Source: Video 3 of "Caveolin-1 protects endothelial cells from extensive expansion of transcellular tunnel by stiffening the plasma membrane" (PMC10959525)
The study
The authors treat primary human umbilical vein endothelial cells (HUVECs) with ExoC3, a bacterial toxin that inhibits the small GTPase RhoA and is known to induce transendothelial cell macroapertures (TEMs), tunnels passing right through a cell. They use siRNA to deplete caveola proteins and test whether tunnel formation and dynamics are affected.

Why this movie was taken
It is the cavin-1 (PTRF) siRNA example, to be compared with control siRNA (Video 1) and caveolin-1 siRNA (Video 2). The cell was exposed to ExoC3 at 100 μg/ml for 24 h. It expresses LifeAct-GFP, which labels F-actin (shown in white on black); the authors use the LifeAct signal around TEMs to outline them. Single panel, live spinning disk confocal imaging at 37°C. Caption interval 20.5 s per frame; printed clock 00:00 to 59:44 min. Scale bar 10 µm. The siRNA is not labelled in the frames; identification rests on the file name and caption.

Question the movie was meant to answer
How, if at all, do the number, size and position of tunnels change over about an hour in a cavin-1-depleted, toxin-treated cell?

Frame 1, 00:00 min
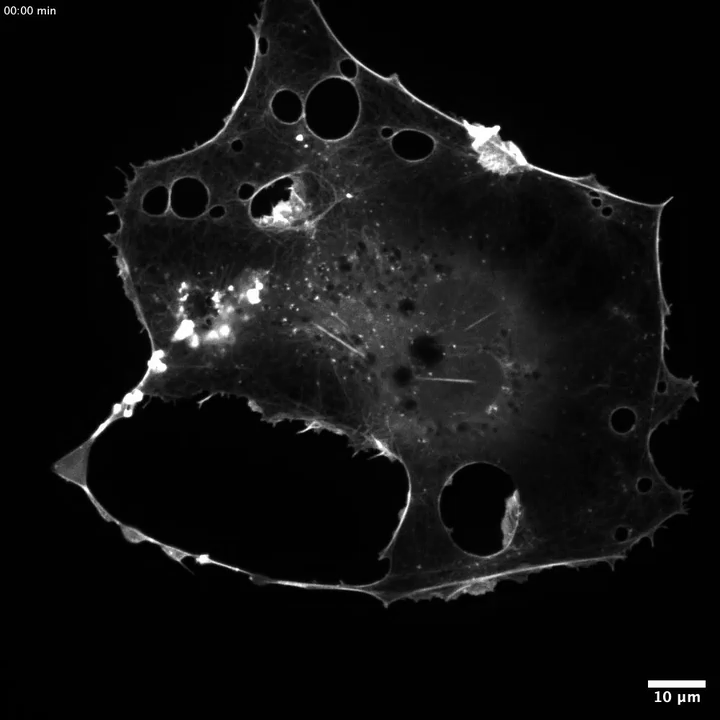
This is a HUVEC in which ExoC3 has inactivated RhoA. RhoA normally drives actomyosin contraction, which keeps an endothelial cell thick enough to hold its apical and basal membranes apart. In other work, losing it lets the cell spread and thin until the two membranes meet and fuse. Membrane tension then widens the tunnel, an actin rim resists the widening, and actin-driven membrane extension reseals it. Cavin-1 helps build caveolae, which store membrane and buffer tension, so its depletion may alter how tunnels open, widen or close.

After 24 h of toxin the cell is broadly spread. LifeAct shows a fine meshwork, only a few short straight bundles and strong cortical cables along the concave edges, so contractile stress fibres are largely gone. More than a dozen tunnels, about 1.5 to 16 µm across, perforate the thin periphery and spare the thicker perinuclear region, where unrimmed dark spots are probably vesicles. Many tunnels are smooth and round, as expected when tension is balanced at the rim. Two hold actin-rich sheets, probably closure attempts. The opening more than 50 µm wide, enclosed by a thin strand, could be a giant tunnel or a gap bridged by a cell arm. The actin clumps nearby remain unexplained, and one frame cannot show which tunnels are growing.

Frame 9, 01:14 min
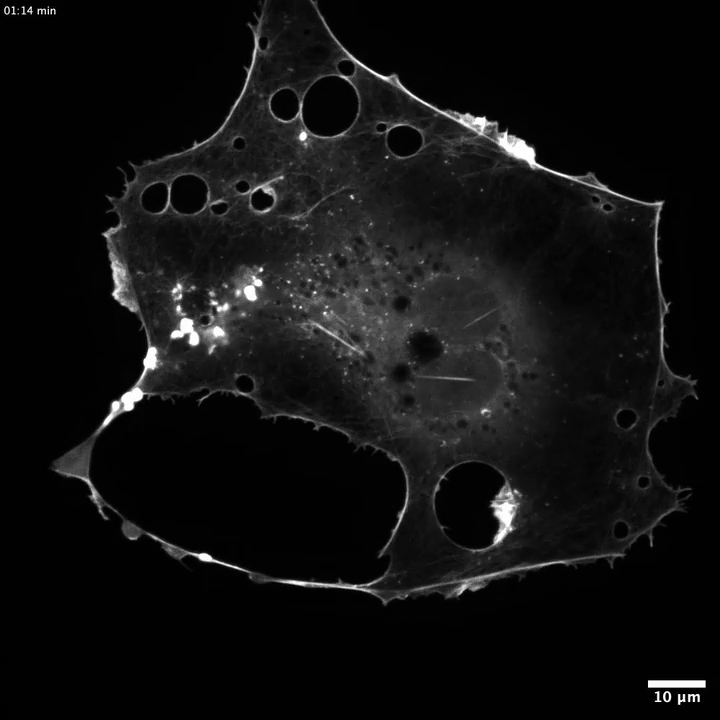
The cell is resealing old tunnels while opening a new one. The tunnel left of the perinuclear region, which held an actin-rich sheet, narrows from roughly 8 to 4 µm in 74 s as the sheet advances mainly from its cell-body side. This supports the closure reading, and the speed and ruffled front suggest a lamellipodium, probably driven by Arp2/3 branching, rather than a contracting ring. Actin arcs left on that side probably mark the former rim.

The sheet in the large lower tunnel also thickens and pushes inward, but that tunnel has barely shrunk. Several small peripheral tunnels narrow slightly without a visible sheet.

Beside the margin of the giant opening, a new tunnel about 3 µm wide appears within one 19-s interval, first as a barely rimmed dark disc and then with a faint LifeAct edge. This fits fast, tension-driven opening followed by actin recruitment. Ruffling also grows along the left edge, so RhoA loss has left protrusive actin active.

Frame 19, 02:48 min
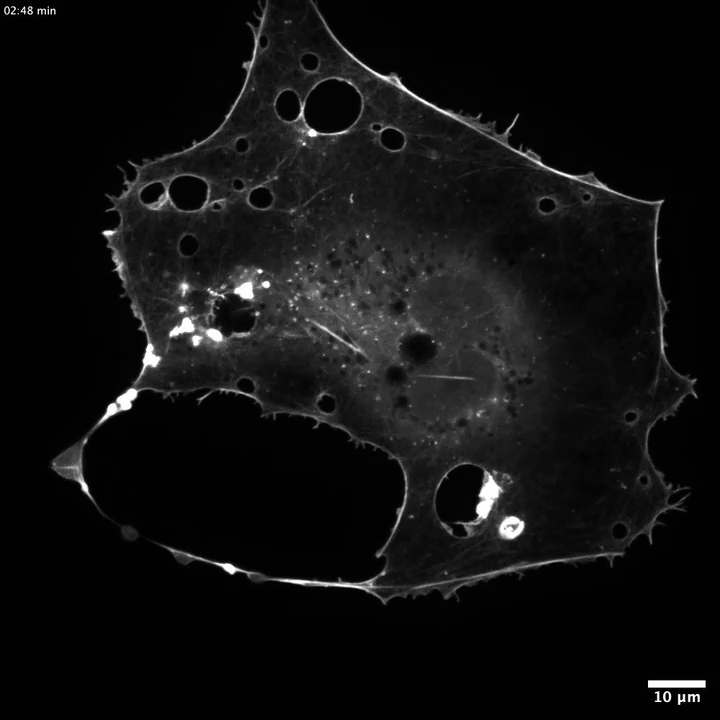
The cell is opening tunnels faster than it seals them. Four new ones, about 3 µm wide, appear at scattered sites in the thin periphery; the one beside the giant opening begins as a barely rimmed dark disc and gains a LifeAct edge within 19 s, again fitting opening before actin recruitment. A fifth, among the actin clumps, widens to about 7 µm in roughly a minute, with a ragged edge. The others stay small, perhaps because their rims or lower local tension limit them.

Meanwhile the large lower tunnel finally shrinks, from about 13 to 9 µm, as its sheet advances and an actin bridge cuts off a small side pocket. The actin ring left behind the sheet could be a ruffle folding over or a tiny sealing hole. Another sheet enters the leftmost tunnel, and a tunnel near the upper cell arm closes.

Closure can also stall: the tunnel that narrowed earlier has lost its sheet and sits round at 4 µm. The strand bounding the giant opening has thinned locally, as have the edge ruffles.

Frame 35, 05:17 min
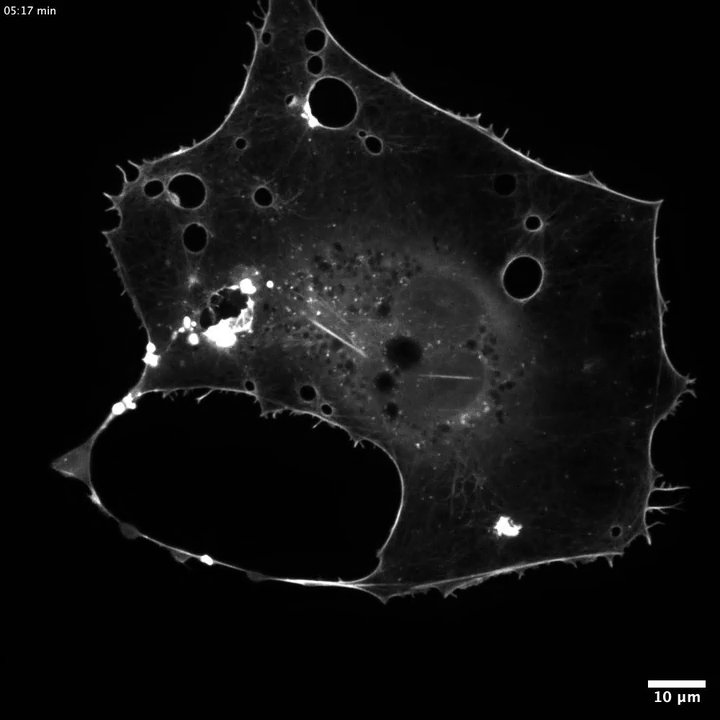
The cell finishes sealing its large lower tunnel, and the end goes fastest. The sheet crosses the remaining gap, leaving a roughly 1 µm hole at 04:02 and none by 04:21. The closing network, a dense actin mesh, then fades to sparse filaments within a minute, so it is probably disassembled once there is no edge left to extend.

Beside it, the small actin ring fades, a dark hole about 3 µm wide opens in its place, and actin fills that in turn. The ring was therefore more likely a sealing hole than a folded ruffle, and a fresh seal may be a weak spot.

New tunnels keep opening. One right of the nucleus appears within 37 s and widens to about 7 µm as its LifeAct rim brightens, and a barely rimmed disc has just appeared above it. Several small peripheral tunnels vanish, actin crowds into the clump-side tunnel, and the large upper tunnel's neighbour nearly closes. The thinned strand has held.

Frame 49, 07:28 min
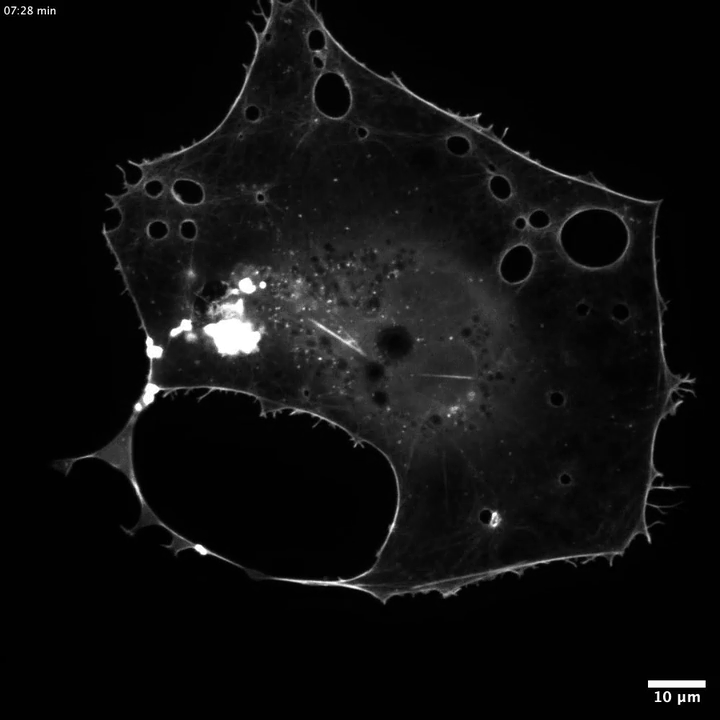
The cell opens its largest new tunnel so far. The thin periphery right of the nucleus is intact at 06:32, but 19 s later holds a faintly rimmed hole about 11 µm wide. It reaches only about 12 µm as its LifeAct rim brightens by 07:09, and barely changes by 07:28. That fits explosive, tension-driven widening that stalls as the rim forms and tension falls. Several older tunnels narrow, including one near the giant opening's upper margin that shrinks late from about 3 to 1 µm. Shared membrane tension could link these events, but active sealing also contributes.

The repeatedly sealed site at the bottom fills with dense actin, which disperses by 06:13. Another hole opens within about 3 µm by 06:32 and gains actin again, strengthening the weak-spot idea. Actin also largely fills the clump-side tunnel.

The strand around the giant opening pulls inward by about 7 µm on its outer side, leaving thin tethers. This looks like adhesion release and recoil, narrowing the opening without a closure sheet. Barely rimmed discs on the right show that nucleation continues.

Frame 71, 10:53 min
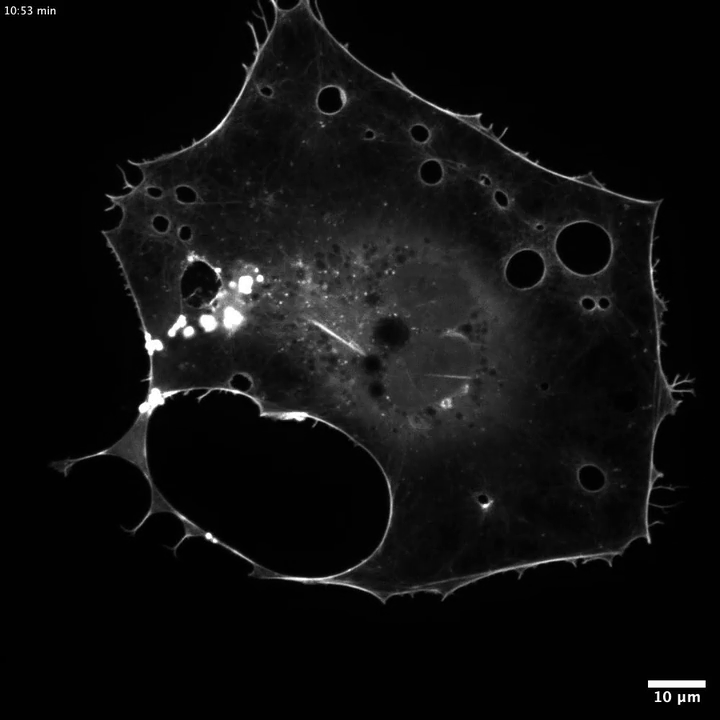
The cell keeps turning tunnels over, and some seals fail. At the lower weak spot, dense actin fills the hole by 08:05 and disperses by 09:01; 19 s later a hole about 4 µm wide is open, and it then narrows again beside a bright actin patch. Repeated reopening after dispersal suggests the patch stays thin or loses support once its closing actin disassembles. The clump-side tunnel also reopens, by 08:05, and stays about 7 µm wide with thin actin strands across it. Its neighbouring clump breaks into smaller bodies, perhaps releasing actin.

Other closures succeed: the two small upper tunnels vanish, and their large neighbour narrows to about 5 µm behind an actin crescent. The largest new tunnel shrinks slowly from about 12 to 10 µm and rounds without a visible sheet. The rim need not be squeezing it shut: laser cutting of such tunnels showed a stiff rim cable that resists widening but does not contract (PMC5490010). Relaxing membrane tension, or membrane extension too thin to see, would fit better.

Fresh tunnels open in the upper periphery (unrimmed at 08:24, rimmed by 09:01), at lower right and beside the giant opening. Its outer strand keeps recoiling, while its inner margin ruffles.

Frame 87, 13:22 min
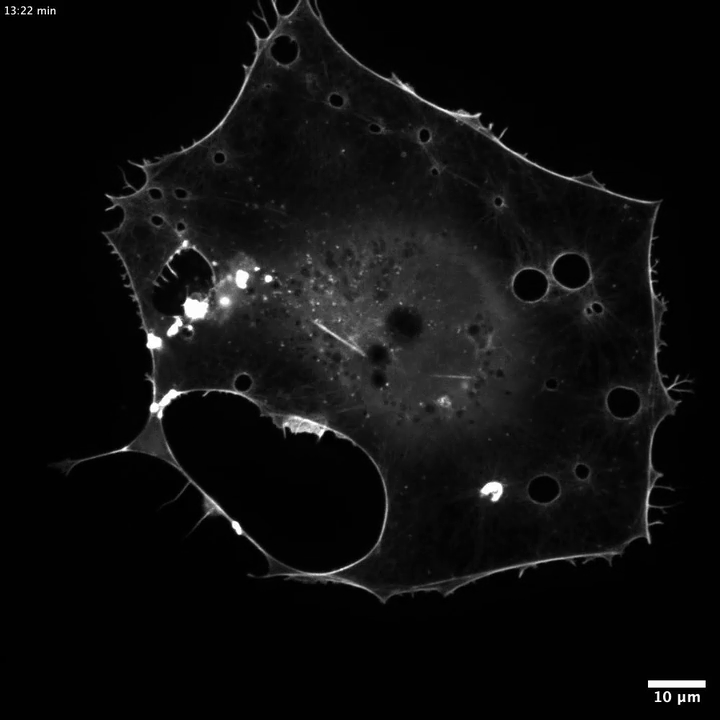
The cell keeps exchanging old tunnels for new ones. Right of the nucleus, a faint disc about 4 µm wide at 10:53 is a barely rimmed, slightly two-lobed hole about 6 µm wide by 11:12; it gains its LifeAct rim by 11:30 and then does not widen. Another of similar size opens between 12:08 and 12:26 beside the lower weak spot, and a third, about 5 µm, at the upper arm after 12:45. Meanwhile the largest new tunnel narrows steadily from about 10 to 6.5 µm, still round and sheet-free, and two upper tunnels shrink to about 2.5 and 1.5 µm. New openings thus continue without lasting enlargement of their neighbours.

The clump-side tunnel expands abruptly after 12:45, to about 12 µm. Actin spikes mark its former margin, so the rim probably failed or merged with a hole opening beside it.

At the weak spot, actin fills the hole by 11:30, then grows into a much brighter horseshoe about 4 µm across, denser than in earlier seals. Along the giant opening, the inner margin extends a spiked, ruffling sheet, while the outer strand moves another 5 µm inward and straightens as its tethers thin, consistent with continued adhesion release.

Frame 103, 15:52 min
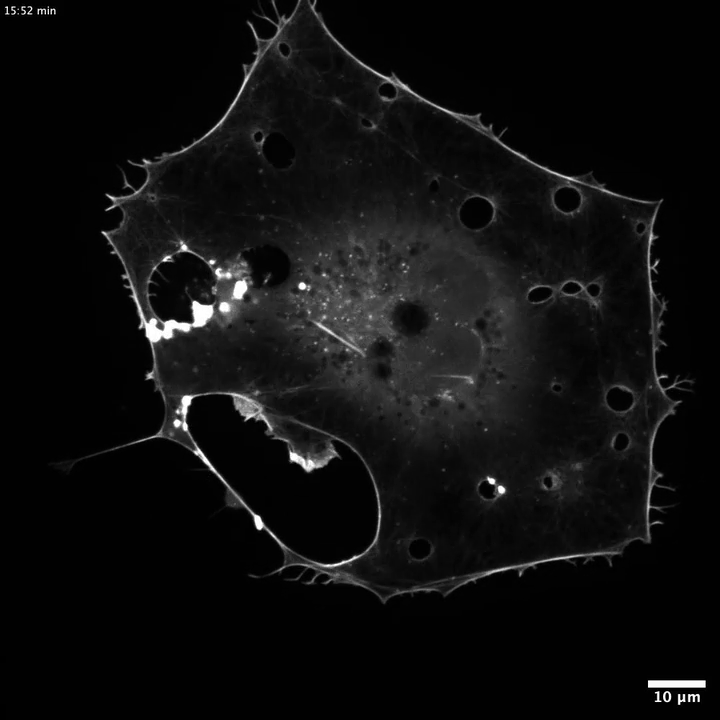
The cell swaps tunnels in a burst: it closes or narrows many older ones, then opens several large ones. A disc right of the upper perinuclear region is barely rimmed at 14:56 and has a clear LifeAct rim, about 6 µm wide, by 15:52. After 15:14, holes about 6 and 8 µm wide appear to the left, still largely rimless, fitting opening before actin recruitment. Lost openings may restore membrane tension and favour nucleation, but the timing alone cannot prove it.

Most upper-left tunnels vanish. The pair right of the nucleus shrinks and flattens into ellipses, so local cortical pull probably outweighs even rim tension. The tunnel beside the weak spot narrows from about 5.5 to 2 µm within an actin halo. The weak spot's dense horseshoe disperses by 14:37, and a hole reopens there by 14:56, so heavy actin filling does not secure the seal.

The giant opening now narrows by two routes: its strand recoils while the inner ruffling sheet advances several micrometres.

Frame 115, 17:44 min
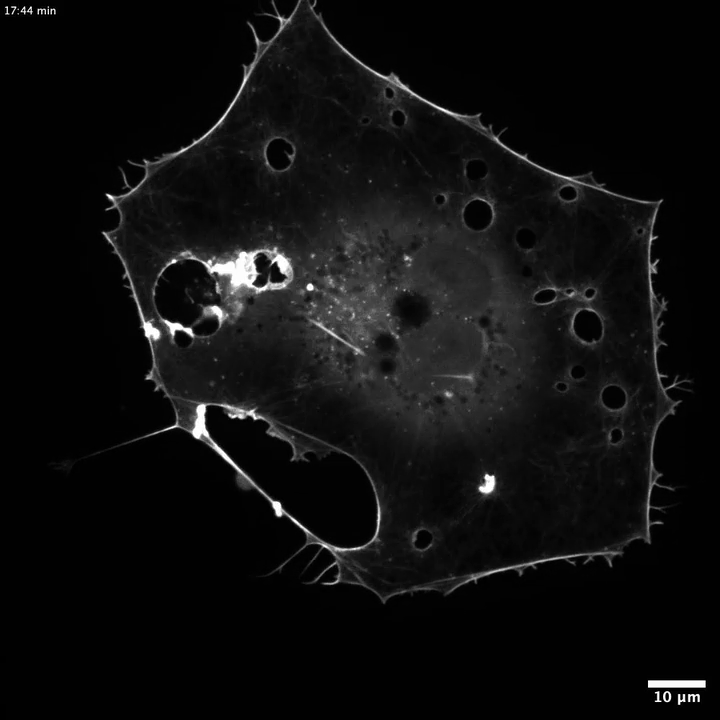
The cell keeps exchanging tunnels, now opening and sealing fastest around the actin clumps. The 8 µm hole beside them bears inward actin spikes by 16:10. These thicken from 16:48 into dense sheets, which by 17:44 divide the shrinking gap into small lobes. The spikes could begin as retraction tethers, but their merging into sheets favours protrusive closure, perhaps fed by actin from the adjacent clumps. Meanwhile the clump at the neighbouring tunnel's lower margin breaks up, and two holes open there by 17:06, separated by actin strands.

Right of the nucleus, a barely rimmed disc at 17:06 becomes a rimmed tunnel 5–6 µm wide by 17:44. Newer rimless discs appear above and below it, again fitting opening before actin recruitment. Several upper tunnels shrink or vanish, the weak spot refills with dense actin and its neighbour closes.

At the giant opening, the inner sheet stalls and its bright ruffles fade, while the outer strand moves another 3–4 µm inward, leaving new tethers. Recoil now accounts for most of the narrowing.

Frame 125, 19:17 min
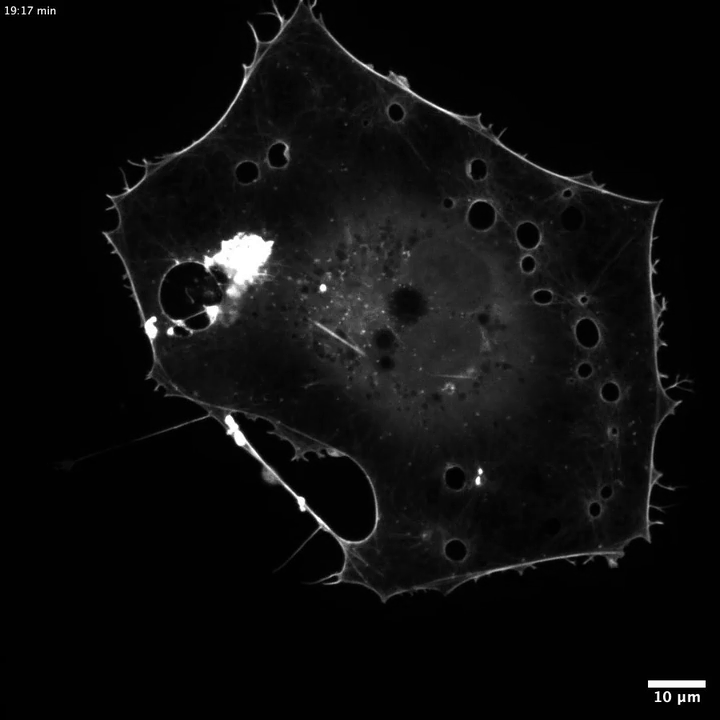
The cell seals the hole beside the actin clumps and opens new tunnels elsewhere. Its dense sheets reduce that 8 µm hole to a small gap by 18:21 and close it by about 18:58. Actin keeps accumulating afterwards, leaving a mass roughly 9 µm across, so assembly or compaction outlasts closure. Whether this seal disperses and reopens will test the weak-spot idea.

New tunnels appear first as barely rimmed discs: upper left and at the bottom at 18:21, then beside the weak spot at 18:58. Each gains a LifeAct rim within about 19 s and reaches about 4 µm. The weak spot's own actin splits into two bright remnants with no hole between them, while its new neighbour opens about 4 µm away, suggesting the surrounding zone is thin too.

Right of the nucleus, earlier rimless discs become rimmed tunnels, and another disc appears above as several neighbours shrink. The outer strand recoils roughly another 5 µm, losing tethers, while the inner sheet barely advances.

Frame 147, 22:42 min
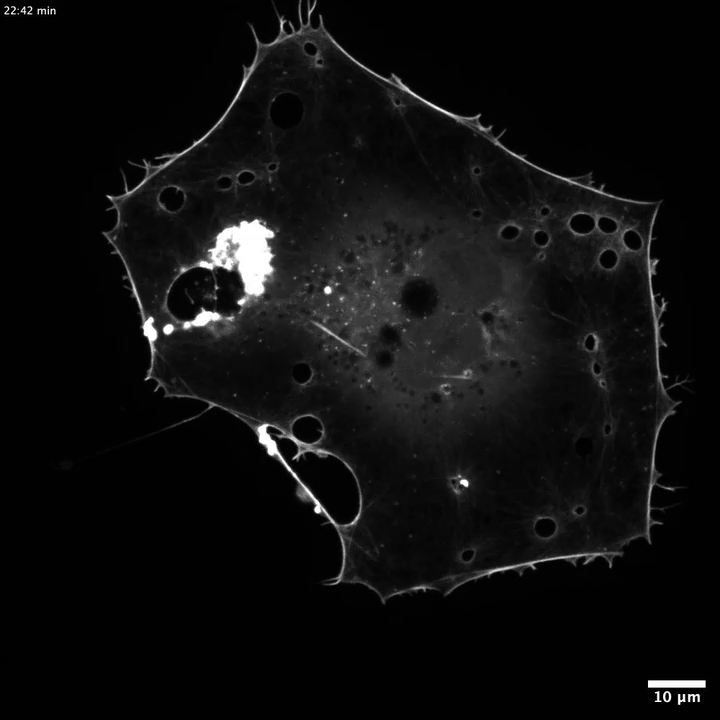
The cell opens tunnels in clusters while older ones nearby shrink. The rimless disc in the upper-right periphery gains a LifeAct rim by 19:54 at about 5 µm, then narrows into an ellipse as three neighbours open close by. Meanwhile, the 5 µm tunnel right of the nucleus shrinks to about 1.5 µm. This clustering suggests a locally thin zone, where each opening relieves too little tension to protect its surroundings.

Beside the giant opening, a barely rimmed disc at 20:13 becomes a rimmed, ragged tunnel about 7 µm wide by 20:50, then narrows to about 5.5 µm. A rimless 6 µm disc has just appeared in the upper arm.

At the weak spot, actin flares again, and the neighbouring hole narrows almost to closure as actin spikes enter it. The actin-clump mass has not dispersed, but a second lobe opens along its edge, divided from the old tunnel by a thin actin strand.

The giant opening's strand moves inward again, and its smooth inner margin now advances about 3 µm too.

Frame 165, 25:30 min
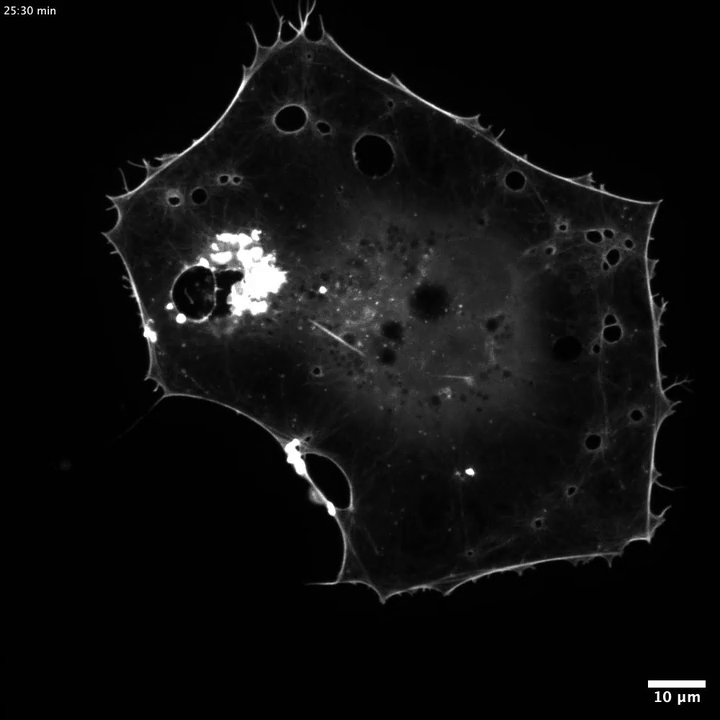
The cell narrows tunnels across the periphery and then opens several within one short interval. The upper-right cluster falls from about 4 to 2–2.5 µm, the tunnel below the clumps from 3.5 to just over 1 µm, and the ragged one beside the giant opening nearly closes, mostly without sheets. After 24:53, a tunnel about 7 µm wide opens above the perinuclear region, first rimless and then rimmed, another of 3.5 µm opens near the upper-right edge, and a rimless 5 µm disc appears right of the nucleus. A cycle in which closure restores membrane tension and favours nucleation would fit, but so would chance: the cell has been opening roughly two to three tunnels a minute all along, so three in 37 s is not unusual.

The upper-arm disc gains its LifeAct rim by 23:01, then barely widens, fitting rim-limited growth.

At the clumps, actin pushes into the newer lobe and fills much of it, while the mass above fragments, suggesting redistribution toward the gap. The weak spot now shows no clear hole.

The giant opening's strand creeps inward by only about 2 µm, its inner margin advances as far, and its side pocket closes, leaving a gap about 10 µm long.

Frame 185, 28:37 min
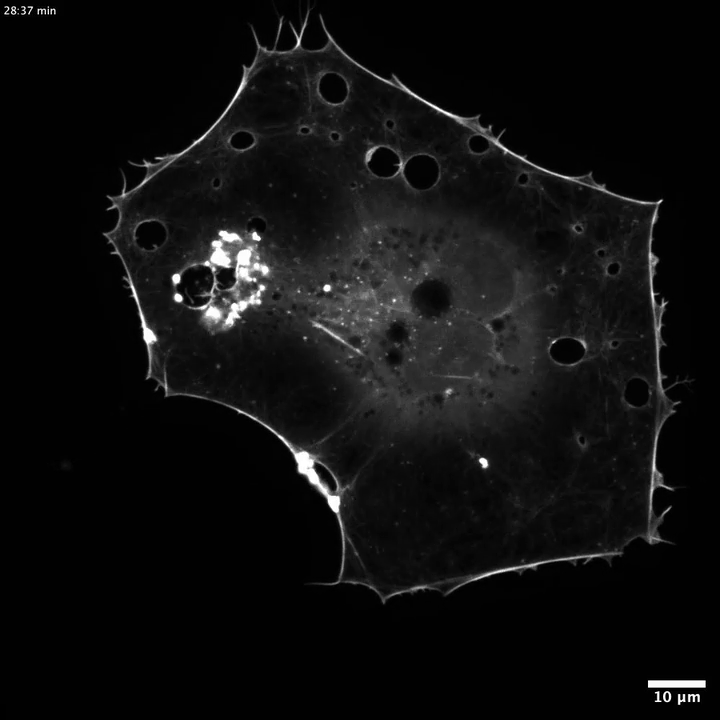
The cell now opens tunnels in succession rather than in one burst, so the cycle of closures followed by clustered openings looks less regular. The right nuclear tunnel is rimmed and about 7 µm wide by 25:49, then narrows. Rimless discs appear at upper left by 26:26, then in the upper arm and beside the perinuclear tunnel by 27:22, and at the left margin by 28:00. Each later gains LifeAct. More openings appear by 28:37, including one above the clumps.

Closures keep pace: an upper-left tunnel falls from about 6 to 1.5 µm without an obvious sheet, and the small lower tunnels vanish. The weak spot stays closed, its actin reduced to compact remnants.

The clump actin swells into the newer lobe, then breaks up by 27:04 and leaves a hole about 4 µm wide. Filling without sealing suggests that poorly anchored actin disassembled or retracted.

At the giant opening, the inner margin now closes on a nearly stationary strand, halving the gap to about 5 µm.

